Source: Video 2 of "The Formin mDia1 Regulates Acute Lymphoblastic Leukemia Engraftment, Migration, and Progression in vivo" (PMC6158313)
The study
The authors use shRNA to deplete mDia1, a protein that builds linear actin filaments, in a mouse Bcr-Abl pre-B acute lymphoblastic leukemia line (B-ALL), and test what it does in leukemia cell migration and spread.

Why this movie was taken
It is the mDia1 knock-down example; a companion movie shows a control cell. ZsGreen+ knock-down B-ALL cells were flowed over a monolayer of mouse bEnd.3 endothelial cells, pre-treated with TNF and the chemokine CXCL12, and kept under 2 dyne/cm2 shear flow. Left: phase contrast; middle: ZsGreen, marking the leukemia cells; right: overlay. In phase contrast, a leukemia cell lying above the monolayer has a white ring, and stepwise loss of the ring is scored as crossing. The middle panel is black in the last frame; the reason is not stated. Spinning-disk microscope, 20X, a frame every 15-25 s; printed clock about 1.5 to 28 min. Scale bar 10 µm.

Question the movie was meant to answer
How does an mDia1 knock-down leukemia cell behave on an endothelial layer under flow, and does it cross?

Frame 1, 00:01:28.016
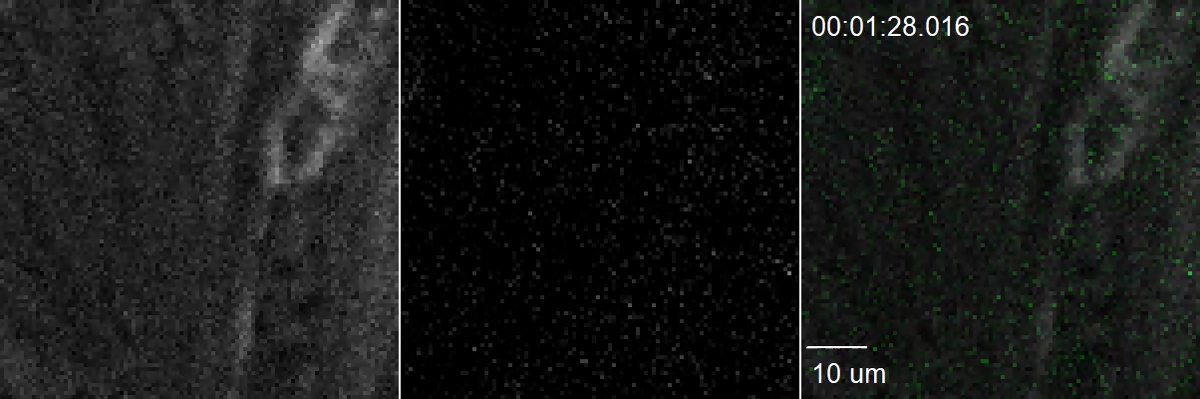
The bEnd.3 endothelial monolayer is a model vessel wall, here still waiting for a leukemia cell. In work on other leukocytes, TNF makes endothelium display selectins and the integrin ligands VCAM-1 and ICAM-1, while surface-bound CXCL12 signals through CXCR4 to activate integrins such as VLA-4 and LFA-1. A passing cell can then arrest against shear, spread, crawl and squeeze through or between endothelial cells. Each later step leans on actin: mDia1, working downstream of Rho, nucleates and elongates linear filaments, which probably help a B-ALL cell polarise, extend protrusions and push its body and nucleus through a narrow gap. The experiment asks which of these steps a cell depleted of mDia1 can still perform under 2 dyne/cm2 flow.

At about 1.5 min no leukemia cell is evident in this field: the ZsGreen channel holds only scattered noise, with no cell-sized signal. The phase-bright loops and long thin ridges therefore most likely belong to the endothelium, perhaps raised cell margins or thick regions near nuclei. Those loops could be mistaken for the white ring of a cell lying on top, but they are angular and lack ZsGreen. Adhesion and crossing have yet to be tested here.

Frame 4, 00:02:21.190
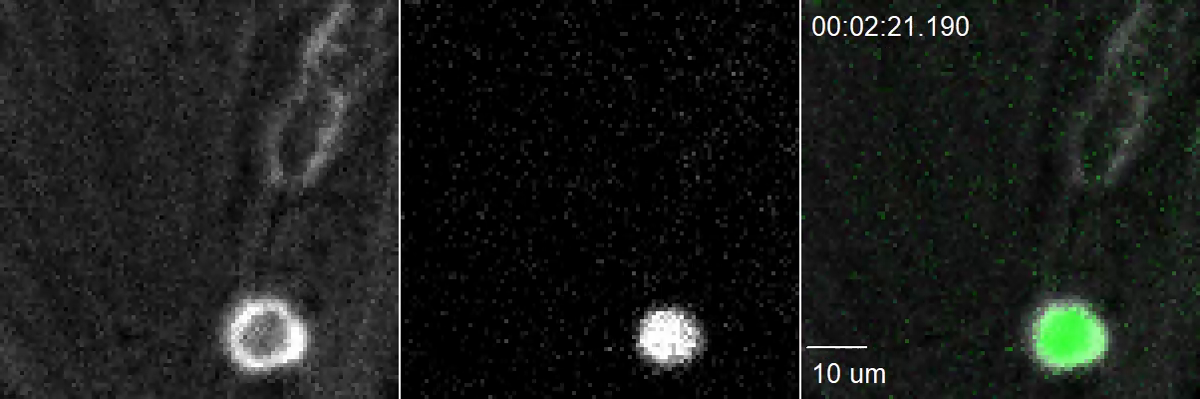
An mDia1-depleted B-ALL cell has been captured from the stream and now sits on the endothelium. Other cells swept past first: a faint, blurred ZsGreen signal at about 1:45, then bodies at 2:03 whose phase and ZsGreen images do not coincide, probably because the cells moved between the two exposures. A phase smear at 1:45, probably a cell in transit, is drawn out in one direction, so the flow appears to run roughly along the thin endothelial ridge, though which way along it is not shown. By 2:21 one cell is sharp and its two images coincide, so it is stationary or nearly so; a single frame cannot separate firm arrest from slow rolling.

Its complete white ring puts it above the monolayer. It is round, about 10 µm across in ZsGreen, with no visible protrusion, so it has not yet spread or polarised. Capture probably relies on endothelial adhesion molecules such as VCAM-1, with CXCL12 rapidly activating the cell's integrins. This first contact is evidently possible despite mDia1 depletion. The cell has settled along the line of the ridge, possibly a cell margin, though that does not show that a junction held it.

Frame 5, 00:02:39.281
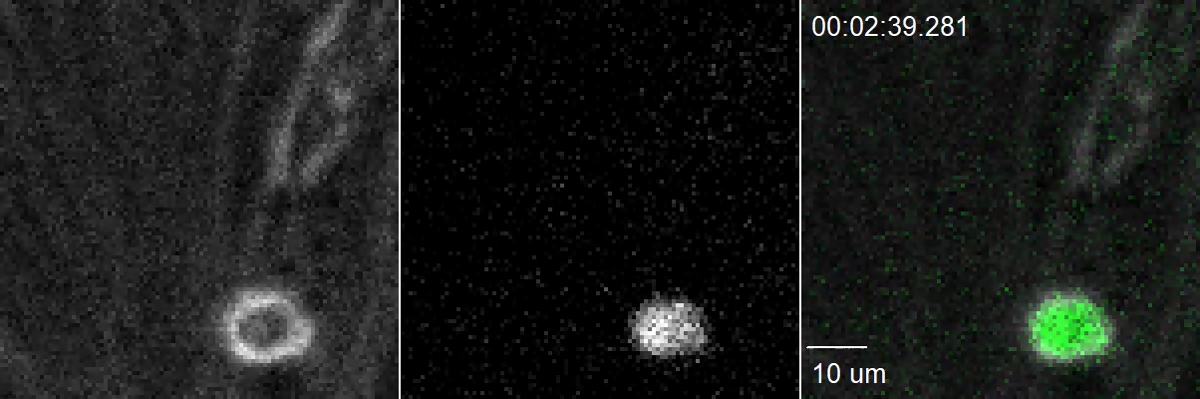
The leukemia cell has arrested firmly: after 18 s under flow its centre has shifted by only about 1-2 µm, whereas rolling leukocytes in other systems usually travel several micrometres per second. This settles the earlier doubt in favour of arrest, most likely through activated integrins such as VLA-4 binding VCAM-1, and shows that this cell can resist the shear despite mDia1 depletion.

The cell is also losing its round outline. Its ZsGreen body is slightly wider and flatter, with a blunt bulge on one side, which may be the start of spreading or a first protrusion. Branched actin built by Arp2/3, or residual mDia1 and other formins, could drive this, though shear deformation is possible too.

The white ring is still closed, so the cell remains above the monolayer. Its ring and ZsGreen are dimmer, but the endothelial ridges have also softened, so a focus shift probably contributes and the dimming is not evidence of crossing.

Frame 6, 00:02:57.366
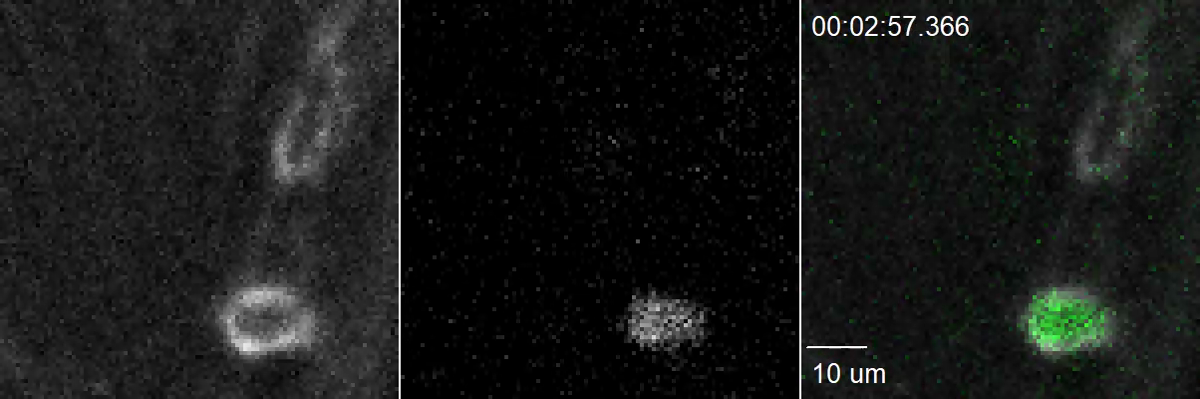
The arrested leukemia cell keeps its grip and is turning from a rounded body into an oval. Its ZsGreen body is now about 13 by 9 µm, against roughly 12.5 by 10 µm before, and the dark centre inside its phase ring has narrowed to a slit-like ellipse, while its centre has moved only about 1 µm. Because the elongation continues from the last frame, early spreading or polarisation is more likely than a passing wobble. Cortical remodelling by Arp2/3 and myosin could drive it with little mDia1, though shear may also be stretching an anchored cell. No distinct leading edge or tail is visible.

The ring remains closed, so crossing has not begun. It is uneven, fainter on one side, but no segment is lost. ZsGreen has dimmed further, which could mean a thinner cell, but changing focus, also suggested by the altered endothelial ridges, or bleaching could do the same.

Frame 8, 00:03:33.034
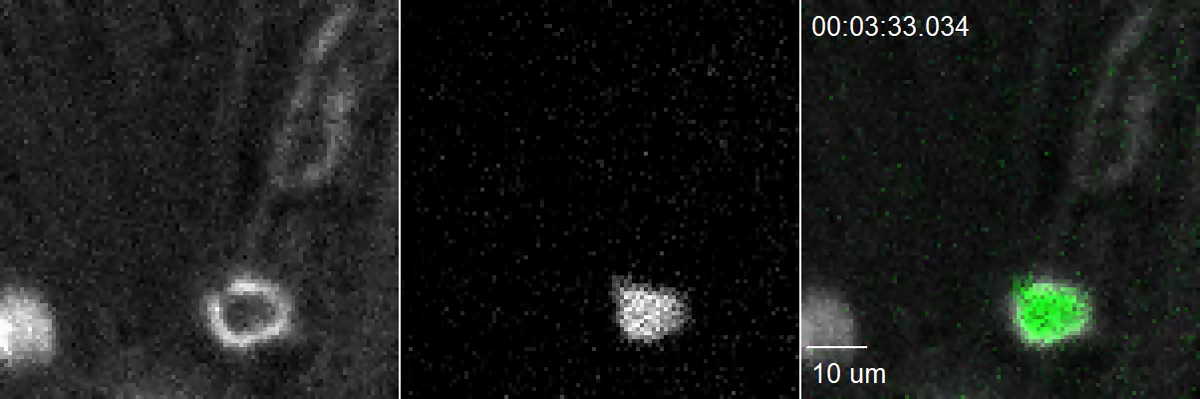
The arrested leukemia cell has begun to shift its grip and creep over the endothelium, moving about 3 µm in 36 s, more of it in the first half. Its ring and ZsGreen body move together while the endothelial loops stay roughly in place. A small pointed corner of ZsGreen has appeared on the side it is moving toward, perhaps a first protrusion. Integrin bonds are probably turning over as Arp2/3-driven actin or residual formins push this edge. The creep runs oblique to the flow axis suggested by the smear at 1:45, which makes simple dragging less likely, though flow could still contribute because its sense along that axis is unknown.

The cell has rounded again, to about 12 by 10 µm, so the earlier elongation was reversible rather than stable polarisation. ZsGreen has brightened, arguing against bleaching as the main cause of the earlier dimming. The ring is crisp but has a narrow weak break, about 2 µm wide, just at the ZsGreen corner; the rest is bright, so the body is still above the monolayer.

A second, blurred cell appears nearby without ZsGreen; it probably passed between exposures, or lacks the reporter.

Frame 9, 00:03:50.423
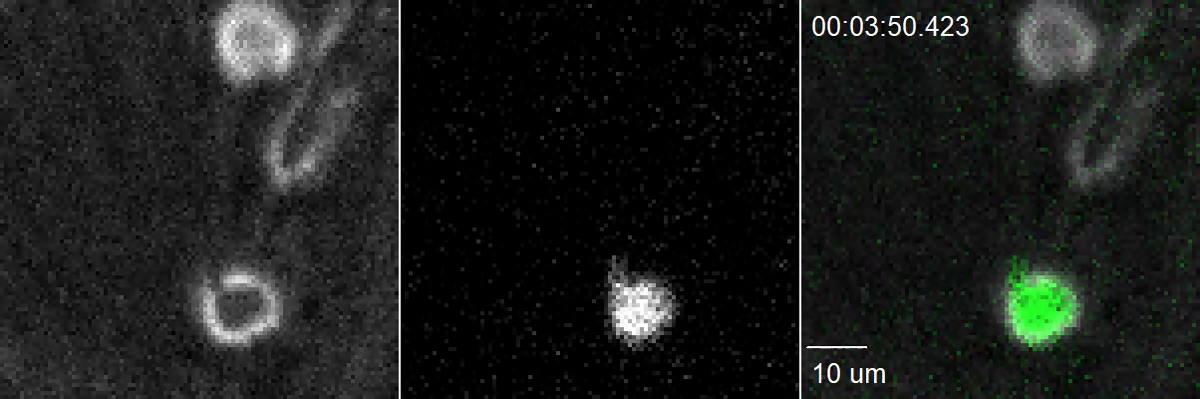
The arrested leukemia cell is extending its first distinct protrusion. The small ZsGreen corner seen 17 s ago has grown into a dim projection about 4 µm long, on the same side and roughly toward the direction of creep, so it now looks like a real protrusion. Its weak ZsGreen suggests a thin process holding little cytoplasm. Arp2/3-branched actin is a likely driver, though residual mDia1 or other formins could contribute, and flow may be drawing out a membrane tether. The body has moved only another 1-2 µm and become rounder, about 10.5 µm across, so the cell is probing more than elongating.

The break in the ring, about 2 µm wide, has deepened slightly where the projection leaves the body, and the projection itself has no white rim. In T cells filmed in the same kind of flow assay, loss of part of the halo at a small fluorescent protrusion is scored as the start of diapedesis (PMC7308091). By that rule this could be a first attempt at crossing, though a very thin front on top could look alike. The rest of the ring is bright, so the body remains above.

The earlier blurred cell is gone and another without ZsGreen appears upstream or downstream, consistent with passing cells.

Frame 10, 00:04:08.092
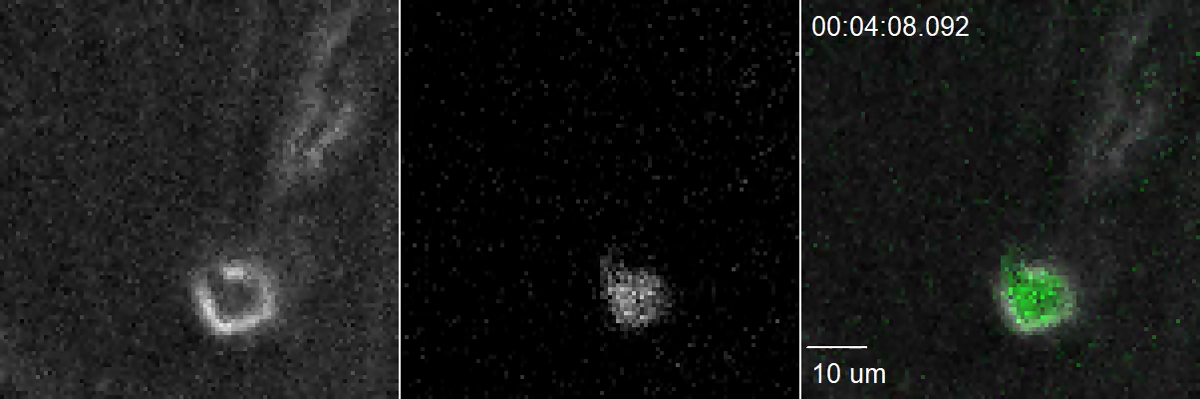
The leukemia cell is keeping its protrusion and carrying its body after it, which looks more like slow crawling than passive wobble. Body and ring have moved together by about 2 µm in 18 s, toward the side bearing the projection, and the dim ZsGreen process is still there, perhaps slightly broader at its base. A projection that lasts two frames and leads the movement suggests a cell with a front: probably Arp2/3-driven actin, with residual mDia1 or other formins possibly helping, while integrin bonds form ahead and release behind. Flow along the same line could still contribute.

The ring remains interrupted near the projection but bright around most of the body, so the body is still above the monolayer, with no clear progress toward crossing. ZsGreen is dimmer, but the endothelial ridges have blurred too, so changing focus probably explains much of this.

The neighbouring cell without ZsGreen has gone, so it had not adhered stably.

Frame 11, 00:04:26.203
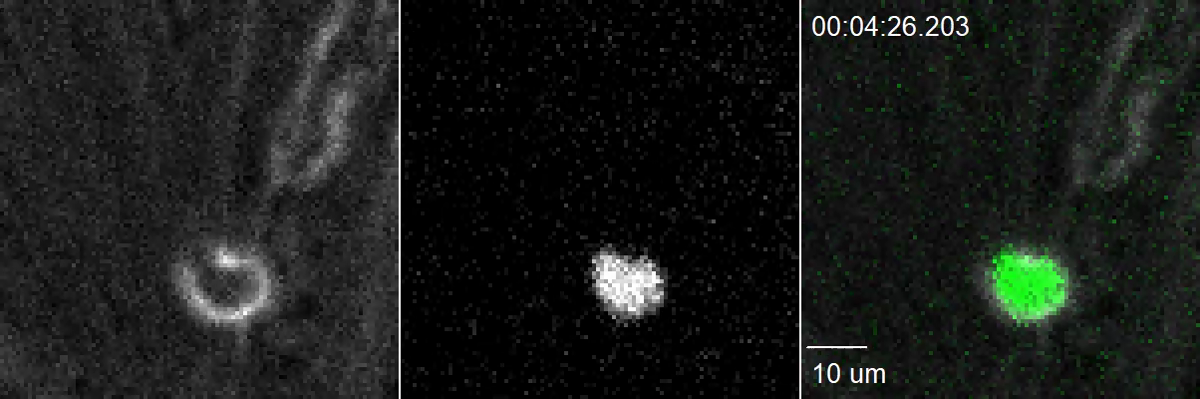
The leukemia cell is filling its protrusion with cytoplasm. The thin, dim process has become a blunt ZsGreen lobe about as bright as the body, with a shallow notch beside it, while the body has crept about another 2 µm the same way in 18 s. Sharper focus explains part of the brightening, but not the lobe's gain relative to the body. This argues against a mere membrane tether: Arp2/3-driven actin probably holds the front open while myosin contraction squeezes cytoplasm into it, despite mDia1 depletion.

The ring's break at the lobe has widened a little, to roughly 3-4 µm, and is at its darkest so far, leaving a C shape, although the endothelial ridges are now crisp, so defocus is unlikely to explain the gap. The lobe could be inserting beneath the endothelium, as the start of a crossing attempt, or lying flat on top. Most of the ring remains bright, so the body is still above the monolayer.

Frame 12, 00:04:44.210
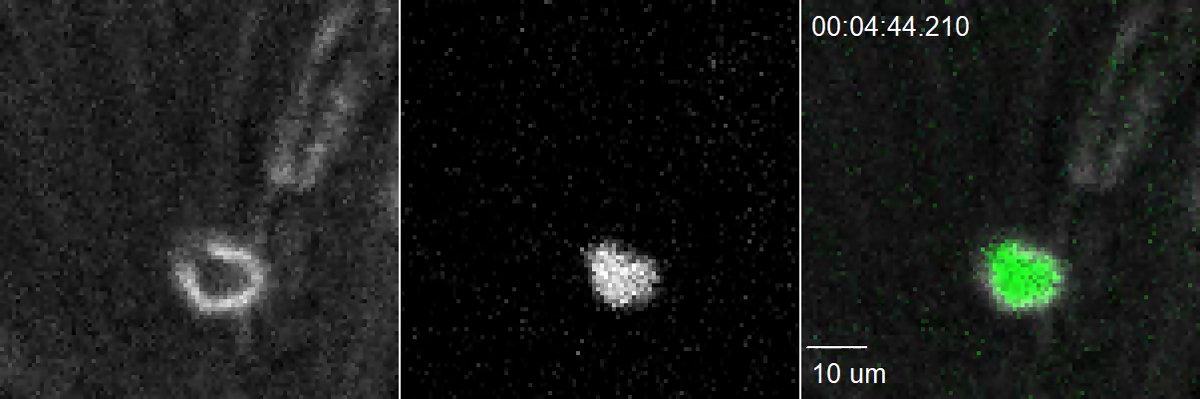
The leukemia cell is drawing its body into its own front: the notch beside the lobe has filled in, so the lobe is now a broad, blunt shoulder of a wedge-shaped cell, while body and ring have moved together by roughly 2 µm in 18 s, again toward the lobe. At about 6 µm per minute, in a steady direction and with a front that persists, this fits slow crawling. Actin assembly at the front, integrin turnover and myosin contraction at the rear probably drive it despite mDia1 depletion, although flow along part of that path could still assist.

The ring's gap at the lobe persists, about 4 µm wide and only slightly less dark than before, so the front has kept its rimless contact with the endothelium without enlarging it much. That fits either a narrow insertion that has stalled or a thin front lying flat on top. Most of the ring remains bright, so the body is still above the monolayer, with no progress toward crossing.

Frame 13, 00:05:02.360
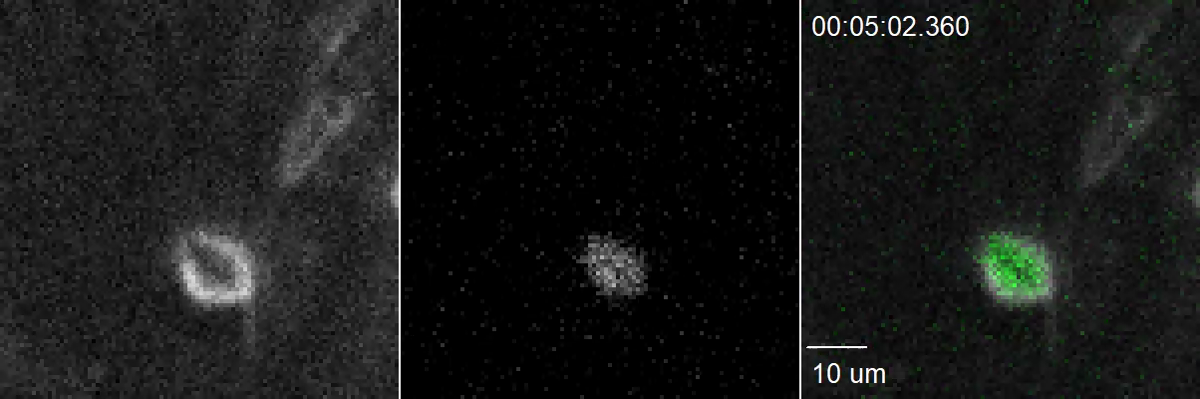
The mDia1-depleted leukemia cell is pulling in its trailing side and becoming a compact oval as it crawls on. Its ZsGreen body has moved another 2 µm or so in 18 s, again toward the former lobe. The trailing side has retracted by about 2 µm while the leading edge has gained only about 1 µm, turning the broad wedge into an oval whose long axis lies roughly along the path. Myosin contraction and integrin release at the rear would probably produce this, with the front advancing more slowly. Flow pushing the cell partly the same way remains possible.

The gap in the phase ring is narrower, roughly 2-3 µm, with a faint rim beginning to bridge it, but it is not closed. The cell may therefore be reabsorbing a front that lay flat, or withdrawing a shallow insertion; its bulk remains above the monolayer. ZsGreen has dimmed, but the endothelial outlines have softened too, so changing focus is the likelier cause and may also blur the gap.

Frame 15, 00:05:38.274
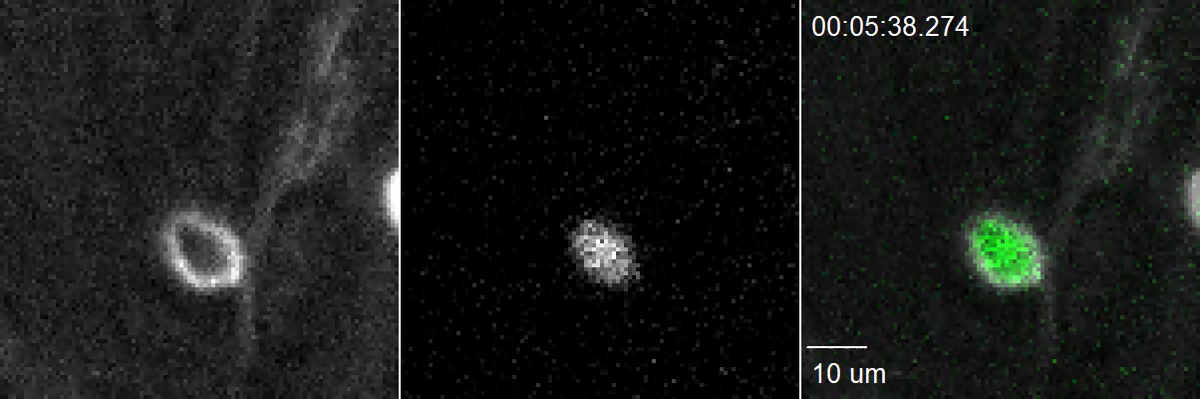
The mDia1-depleted leukemia cell keeps crawling on top of the endothelium, holding its course and letting its first possible crossing attempt lapse. Body and ring have moved together by about 3 µm in 36 s, at a steady pace close to 5 µm per minute, slightly slower than before. The cell remains a compact oval, with its long axis roughly along its path and a small tapered corner at the rear. This suggests polarity without a long protrusion: actin assembly and new integrin bonds probably advance the front while myosin helps release the rear. Its course since arrest runs some 35-40° off the apparent flow axis, which weakens simple drag, though flow could still assist.

The ring is now continuous, only thinner and dimmer over 1-2 µm where the gap had been, while the endothelial ridges are sharp, so the closure is real and the earlier gap was not lasting insertion. ZsGreen has recovered, supporting focus as the cause of the dimming. The thin ridge now runs beside the cell's trailing flank; if it is a junction, the cell is moving away from it rather than using it to cross.

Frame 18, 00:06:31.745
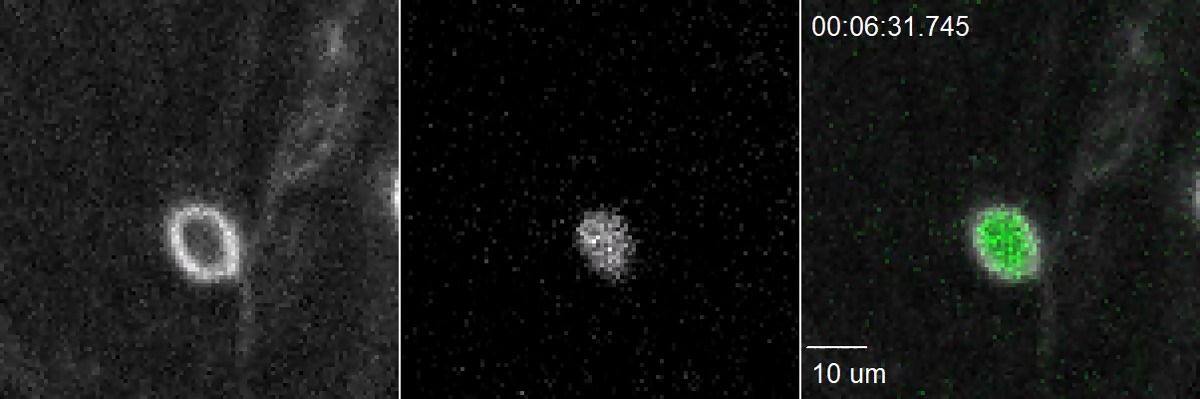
The mDia1-depleted leukemia cell has nearly stopped crawling and is turning on the spot, still attached above the endothelium. Its body and ring together have moved only about 1-1.5 µm in 53 s, against about 5 µm per minute before. The cell has swung its long axis modestly and absorbed its tapered rear corner, leaving a smooth oval with no protrusion. It has probably lost or redirected its front, with cortical actin and myosin rearranging while integrins hold it. If shear stayed constant, the stall makes steady dragging by flow a weaker explanation for the earlier crawl, although strengthening bonds could also have stopped a dragged cell.

The ring remains complete, so no crossing has begun, and the cell still sits just beside the thin ridge.

A second phase-bright cell at the field edge has lingered throughout, shifting only slightly outward, so unlike earlier passers-by it is probably adherent. Too little is in view to judge its ZsGreen.

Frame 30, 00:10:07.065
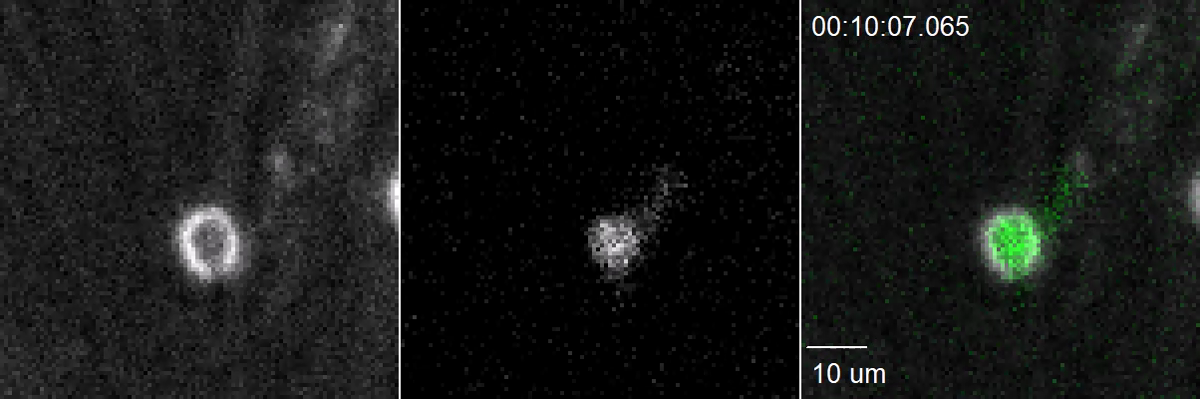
The stalled mDia1-depleted leukemia cell has sent out a long, thin process while its body stays anchored, which is probably an attempt to enter the endothelial layer. A faint ZsGreen fan appeared between about 7:43 and 8:19, reached roughly 12 µm by 8:54, held that length until about 9:50 and has since shortened slightly. The body has moved only about 1 µm and its ring has become smaller and rounder, probably because cytoplasm is flowing into the process. Arp2/3-driven actin, with residual mDia1 or other formins, could push this front; its width and fan-like start make a flow-drawn tether less likely.

The process has no white rim and follows the line of the thin ridge. In the companion control movie a dim, rimless ZsGreen lobe of this kind is the first part of the cell to pass, and T cells in the same kind of assay are scored as attempting to cross when such a protrusion forms (PMC7308091). The process is therefore more likely beneath the endothelium, perhaps at a junction, than very flat on top. This weakens my earlier suggestion that the cell was leaving the ridge rather than using it. In the control the body soon follows its lobe; here the ring, briefly notched away from the process, is nearly complete, so the body remains above and has not crossed.

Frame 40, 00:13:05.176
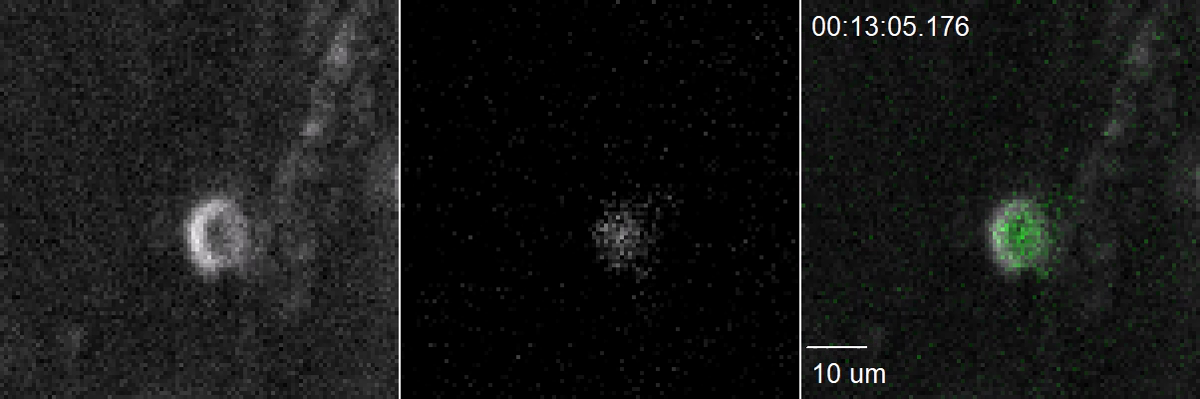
The mDia1-depleted leukemia cell has withdrawn most of its long process and replaced it with short fronts in two directions, so it is still probing the endothelium rather than committing to a crossing. The ZsGreen process was mostly gone by about 10:42-11:00. From then on, a dim ZsGreen skirt a few micrometres wide fans from the flank facing the ridge, changing shape but persisting. From about 11:54 a second thin process, up to roughly 8-10 µm long, comes and goes on the opposite side of the cell from the withdrawn one. The body has edged only about 1.5 µm in 3 min. Arp2/3-driven actin probably keeps renewing these fronts, but two competing fronts may divide the cell's traction, and adhesion or contraction may be too weak to pull the body after either.

The skirt and process lie outside the ring and have no white rim, so they may be edges slipping beneath the endothelium or flat lamellae on top. The ring is now thinner and dimmer on the ridge-facing flank, where it has fallen to roughly half to two thirds of the far side's brightness, making a C. This could be the first stepwise loss, but an earlier gap closed again and ZsGreen fluctuates with focus. Most of the body remains above.

The neighbouring edge cell has lost more than half its brightness, through movement or crossing; too little is visible to tell.

